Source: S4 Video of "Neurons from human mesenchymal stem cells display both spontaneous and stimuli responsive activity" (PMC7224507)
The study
The authors culture human bone marrow mesenchymal stem cells (hMSCs), from healthy donors or from a cell line (UE7T-13), treat them with a medium containing growth factors and other inducers meant to turn them into neurons, and test the cells' markers and calcium activity.

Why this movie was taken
It is the comparison for movies of induced cells. It shows uninduced hMSCs, not given the induction medium; the text cites it with the donor-derived cells, but the caption does not say donor or cell line. Cells are loaded with the calcium dye Fluo-4 (green, brighter when calcium rises) and filmed live on a spinning disk microscope. No stimulation is described for the calcium imaging. Single panel; printed clock at lower left, running from 0 to 05:42.899 (read as min:s), 440 frames, so about 0.8 s apart if evenly spaced. Scale bar 20 µm.

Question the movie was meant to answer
Does calcium signal change over time in uninduced, unstimulated hMSCs, and if so, in which cells and when?

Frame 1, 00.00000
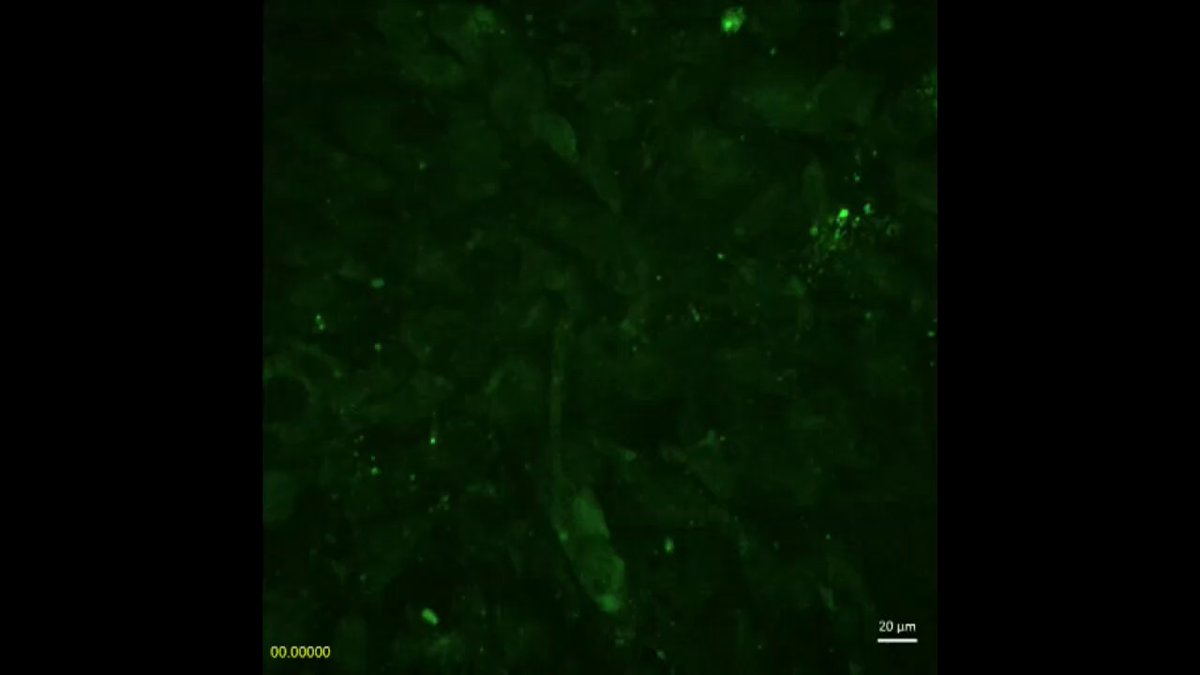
These mesenchymal stem cells are probably mostly at low resting calcium: Fluo-4 in their cytosol is faint across the crowded layer, although dim signal can also mean little dye or a cell out of the focal plane. A resting cell typically holds cytosolic calcium near 100 nM, as pumps move it out across the plasma membrane and back into the endoplasmic reticulum. Opening IP3 receptors on that store, or channels in the plasma membrane, would raise it within seconds and brighten the dye.

In other work, undifferentiated human MSCs often oscillate spontaneously through IP3-driven release sustained by calcium entry, in some cultures triggered by ATP they secrete themselves. So calcium activity without induction would not by itself signify a neuron, and this recording tests how much of it exists at baseline.

One elongated cell stands out modestly, with a brighter body and a long, thin process; MSCs are commonly spindle-shaped, so this is not evidence of neuronal identity. Several other cells show only dim bodies or rims. The intense small grains, clustered in places, are probably dye trapped in lysosome-like compartments, autofluorescent material or debris rather than cytosolic calcium. Whether any cell is active can be judged only from change over time.

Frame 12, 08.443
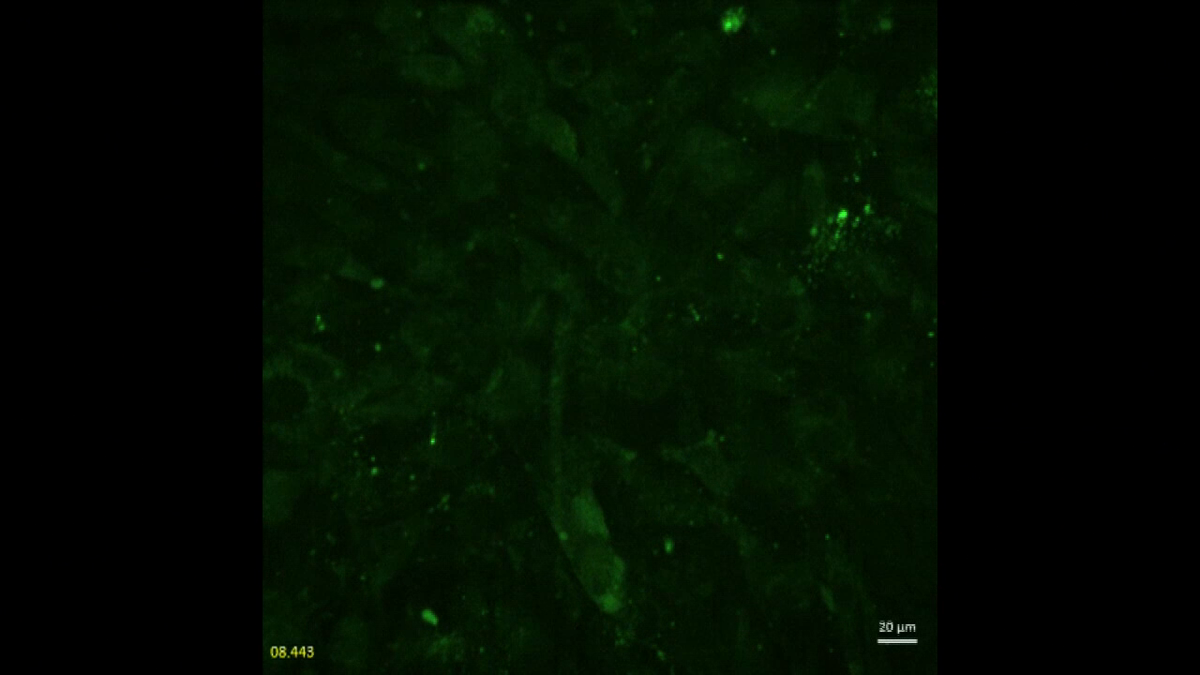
The cells show no calcium transient over these first eight seconds: no cell body brightens and no wave crosses the layer. Fluo-4 signal is already slipping slightly in many cells together, by about 6% in the elongated cell's body, which suits bleaching under the new illumination, and the first seconds of video are also too smoothed to judge small changes. The elongated cell's greater brightness is not a spike caught in progress, since its body and process change no differently from its neighbours. It may simply hold more dye, be thicker, or lie better in focus, although a steadily higher resting calcium is not excluded.

The small bright grains mostly hold their position and nearly their intensity, which fits trapped dye or autofluorescent material, as suggested earlier.

Calcium leak and pumping are probably in balance here. The silence is still weak evidence: in other work on adipose MSCs, spontaneous oscillations recurred at a median of 100 s, with a range of 26 to 514 s [PMC4999807], so an active cell could easily be between spikes.

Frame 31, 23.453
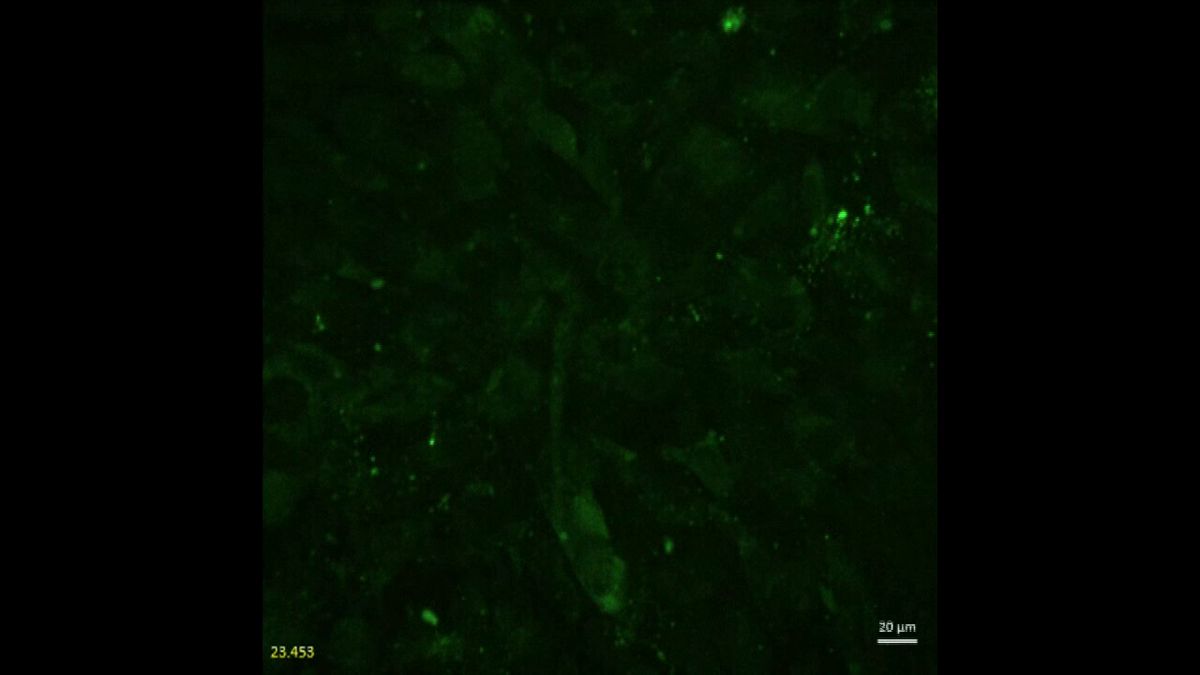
The mesenchymal stem cells show no clear calcium transient through 23 s. No cell body shows a Fluo-4 rise that stands out from flicker, and no signal passes from one cell to the next. The elongated cell loses about a tenth of its signal in body and process alike, smoothly, which makes it still less likely that its brightness is a brief calcium transient.

The cytosolic signal dims in many cells together, with no front moving through the layer. Bleaching explains that better than many cells lowering their calcium in step. The small angular cell beside the elongated one fades a little less than its surroundings, a difference still too small to call a calcium rise.

In other work, store-release transients in MSCs usually last many seconds to tens of seconds, so a strong one in a well-loaded cell should have shown here. Small, local releases could still be lost in such dim cells. The quiet now covers about 23 s, still shorter than the gap between spikes in many oscillating MSCs, so these cells cannot yet be called inactive.

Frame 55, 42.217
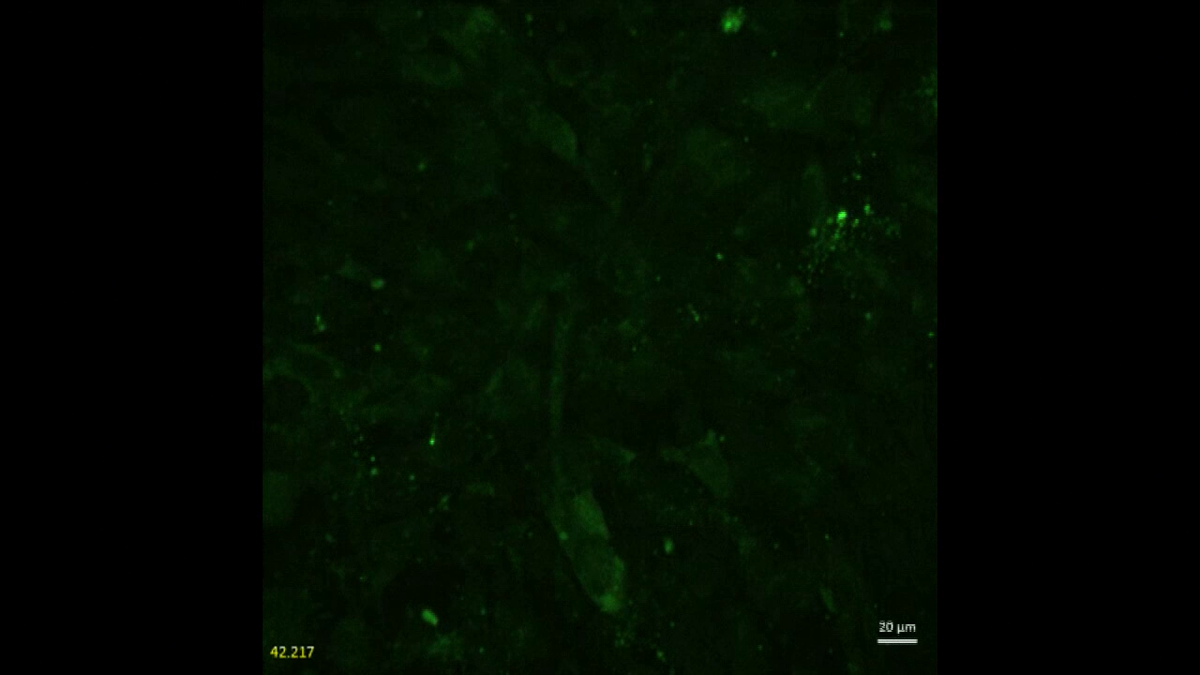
Two of the mesenchymal stem cells now raise their calcium against the general fading. A dim cell beside the far tip of the elongated cell's process stops fading, brightens to a peak near 30 s, about 10% above its surroundings' trend, and is already falling by 42 s. The small angular cell beside the elongated one holds its Fluo-4 signal level while its neighbours fade, so relative to them it gains about 10% and ends the interval near its highest. The gain fills its body but not its bright margin or grains, so movement or refocusing of the whole cell is an unlikely cause.

Both cells climb over ten seconds or more, a pace that suits slow store release or entry outrunning the pumps better than a neuron-like spike. Which source is used cannot be told from Fluo-4 alone. The rises are small, and no wave joins the two cells, so they probably act independently.

The elongated cell fades smoothly and shows no sign of signalling. The shared dimming still looks like bleaching, perhaps with dye pumped out through anion transporters.

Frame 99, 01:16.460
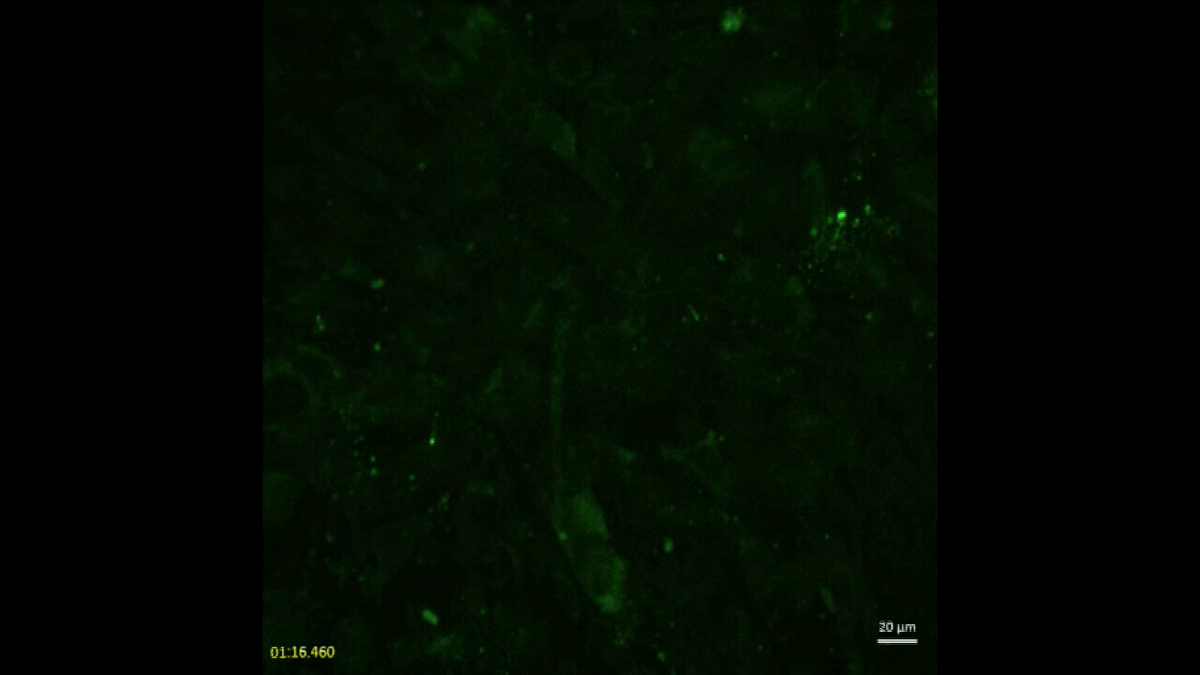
The small angular cell brings its calcium back down. Its body stays high until about 46 s, then loses roughly a quarter of its Fluo-4 signal by 70 to 76 s, while its upper margin and adjacent grains, like the elongated cell, lose only about an eighth. This extra fall, confined to the body, completes a slow rise and recovery lasting most of a minute. Bleaching would not take one cell down so much faster than its neighbours after holding it level. Once dim, the body shows a darker oval, probably the nucleus, inside a slightly brighter rim, so the extra signal had filled the nuclear region too, as calcium usually does by diffusing in from the cytosol.

Pumps into the endoplasmic reticulum and across the plasma membrane probably clear the calcium. The dim cell beside the process tip has also finished its decline by about 58 s, and a few other cells drop faster than the layer, so their calcium may have been raised earlier, with less certainty.

No wave links these cells, and the elongated cell only fades. Activity exists at baseline, but it is weak, slow and confined to a minority.

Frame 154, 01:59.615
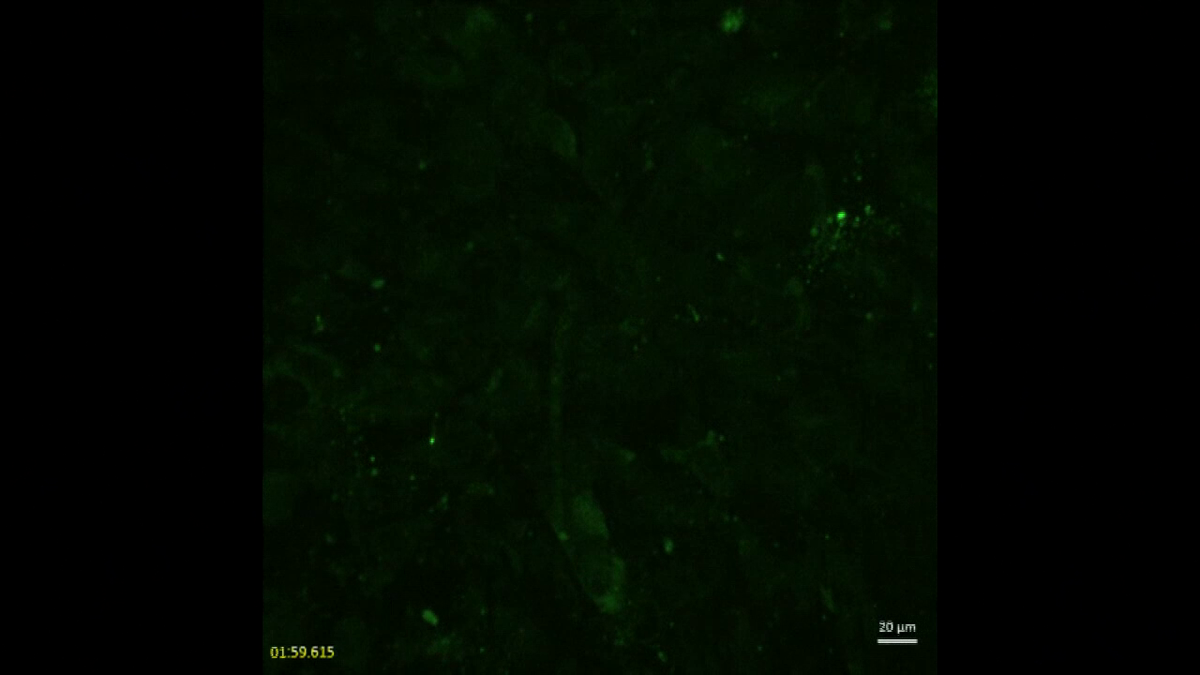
Another mesenchymal stem cell, cut off by the edge of the field, goes through a calcium transient. Its Fluo-4 signal climbs to a peak near 1 min 24 s, about 10% above the local trend, and has fallen back by about 1 min 33 s. This event is briefer than the angular cell's. The brightening fills the visible part of the cell, and its neighbours do not follow, so the calcium rise appears to stay within one cell. Because part of the cell is out of view, where it started is unknown.

The small angular cell stays near its lower level. The elongated cell loses a little more signal from body and process, with no step or starting point.

Some fainter grains on the other side of its process dim as well, while the strongest persist. If those grains are trapped dye or autofluorescent material, their fading cannot report cytosolic calcium, which strengthens the case for bleaching over a shared fall in resting calcium. Dye export could still contribute.

Asynchronous transients in separate cells are what other work describes in undifferentiated MSCs [PMC4999807], though there most cells oscillated.

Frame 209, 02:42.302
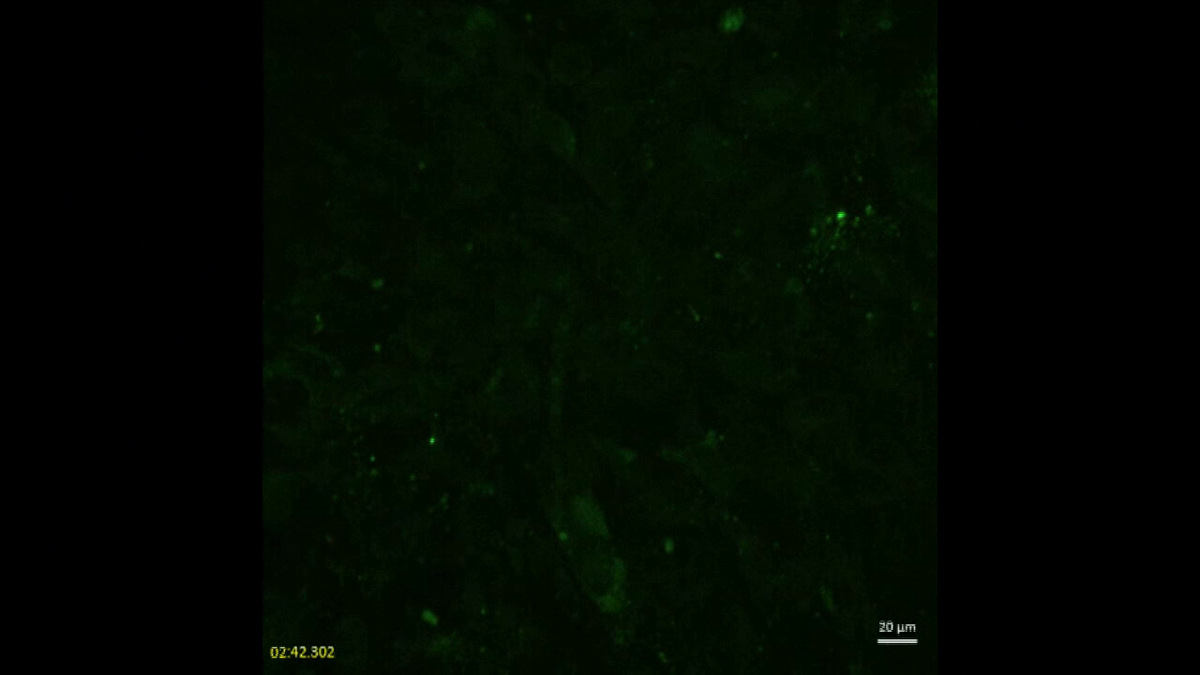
The small angular cell raises its calcium a second time. Its body has dimmed until about 2 min 25 s, then brightens by about 8% to a peak near 2 min 39 s and remains high as the interval ends. This is about two minutes after its first peak. The repeat in the same body makes a chance flicker unlikely and suggests a slow, weak oscillator: calcium release, clearance and store refilling could give such a pause. Its neighbours do not brighten with it.

A faint cell near some drifting grains may also rise and fall around 2 min 26 s, but grain movement makes that reading doubtful.

The elongated cell's process keeps about half of its early contrast and can still be traced. Its fading is gradual along the length, without the body end leading, so it does not look like retraction or a spreading calcium change.

Most cells stay quiet. They could have filled stores and working IP3 receptors but too little IP3 to open them, perhaps because little ATP or other agonist reaches their receptors. Damaged or poorly loaded cells could look just as quiet, and no agonist is described that would tell these apart.

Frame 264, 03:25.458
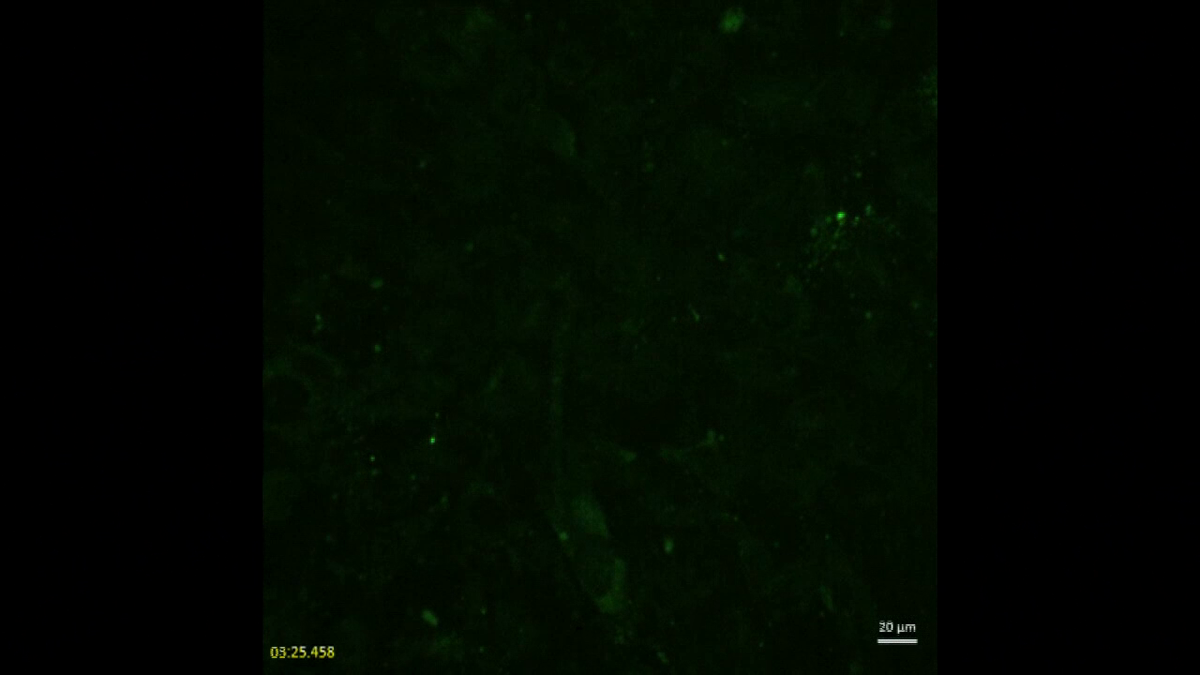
The small angular cell clears its second calcium rise, with its body back at the lower level by about 2 min 54 s. The fall takes some 15 s, faster than its first recovery, so the two events differ in length though both fill the cell body.

The cell at the field edge also repeats itself: its Fluo-4 signal rises by about 5% to a peak near 2 min 48 s and drops by 2 min 56 s, some 84 s after its first peak. It peaks about nine seconds after the angular cell, but the two are far apart and nothing brightens between them, so there is no evidence that one triggers the other.

Both cells now behave like slow oscillators. In other work, adipose MSCs average about 82 s between oscillations with wide variation [PMC4999807], so these intervals are ordinary for undifferentiated cells and need no neuronal explanation.

The elongated cell keeps its outline and a traceable process, and its dimming again has no starting point or moving front. That still favours bleaching or dye loss over cells lowering their calcium together.

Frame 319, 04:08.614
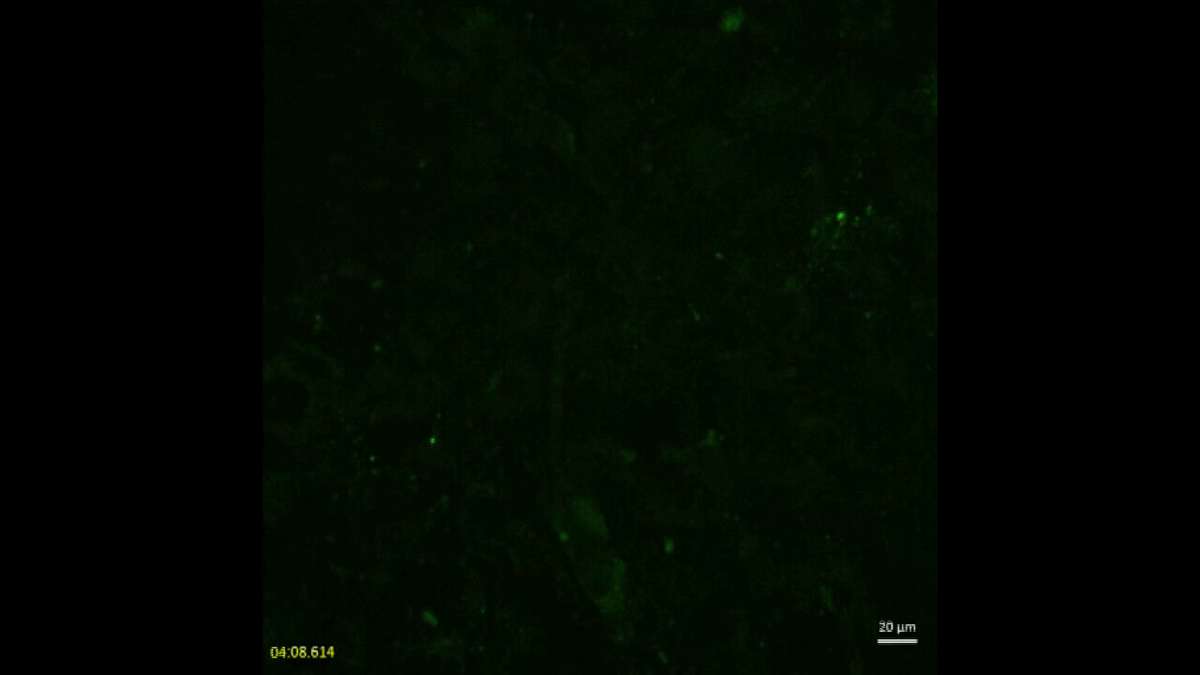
The small angular cell raises its calcium a third time. Its Fluo-4 signal climbs about 10% over some ten seconds to a peak near 3 min 36 s and is mostly back by 3 min 45 s. The cell body brightens while its surroundings stay level. The gap since its previous peak is about 57 s, against two minutes before that, so the rhythm is irregular, as might follow if IP3 production hovers near the threshold for store release. IP3 is not measured, and calcium entry could contribute.

The elongated cell shows no such event. Its brighter oval and the crescent farther from the process keep the same contrast with the dimmer rounded area between them, so the pattern probably reflects dye distribution and cell thickness. The rounded area is the better candidate for the nucleus, since several other cells also show a dim centre within brighter cytosol, but without a nuclear stain this is a guess.

No cell floods with signal and then abruptly empties, as might happen if a plasma membrane ruptured, which argues against acute damage in the better-loaded cells. The slow, shared dimming still fits bleaching or dye loss.

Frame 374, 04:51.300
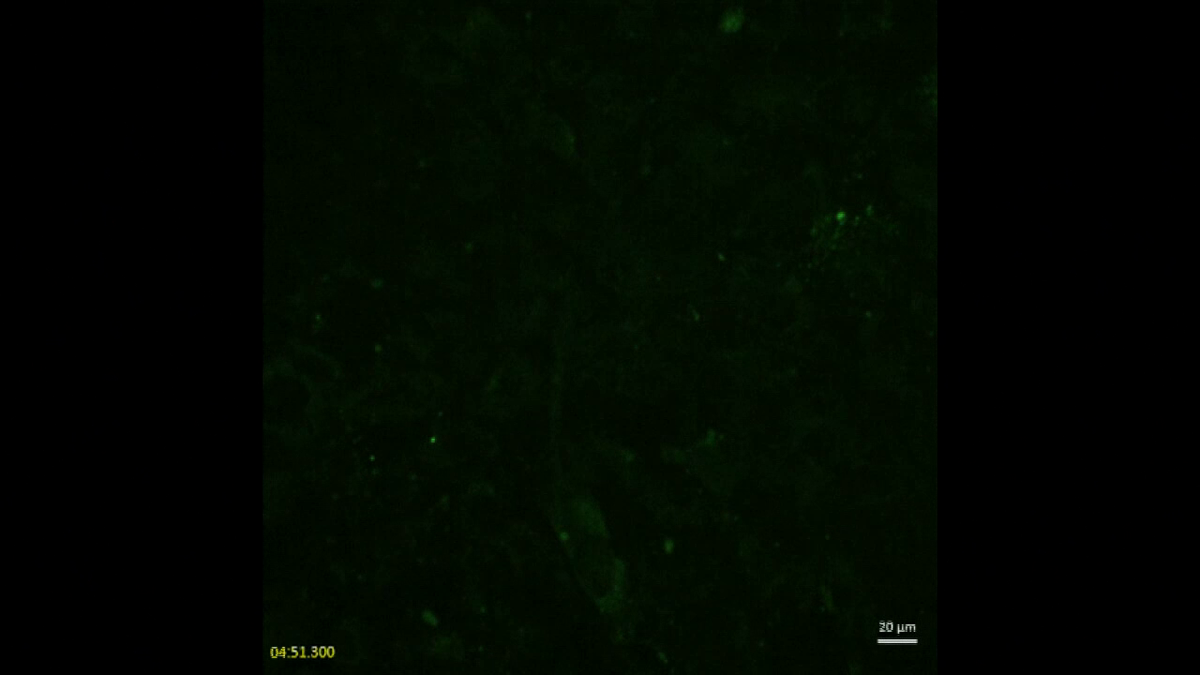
Most mesenchymal stem cells show only fading through 4 min 51 s, and no wave passes between neighbours. The small angular cell stays low for most of the interval, then brightens again by about 8% in the last ten seconds. This is probably a fourth calcium rise, some 75 s after the third, but it fluctuates as it climbs and covers only part of the body clearly, so it is less certain.

In the elongated cell, the oval and the crescent both lose a little Fluo-4 signal, without either one flaring. This fits uneven dye and cell thickness, and the shared fading still fits bleaching or dye loss.

The clustered grains keep their arrangement to within about a micrometre. In other work, lysosomes transported along microtubules can cover several micrometres in this time, although those packed near the nucleus often stay put. The grains are therefore probably anchored compartments or debris, and their stillness says little about the cells' calcium.

Strong oscillations still look unlikely in the elongated cell. In the dimmest cells, the fading makes a negative result increasingly uninformative.

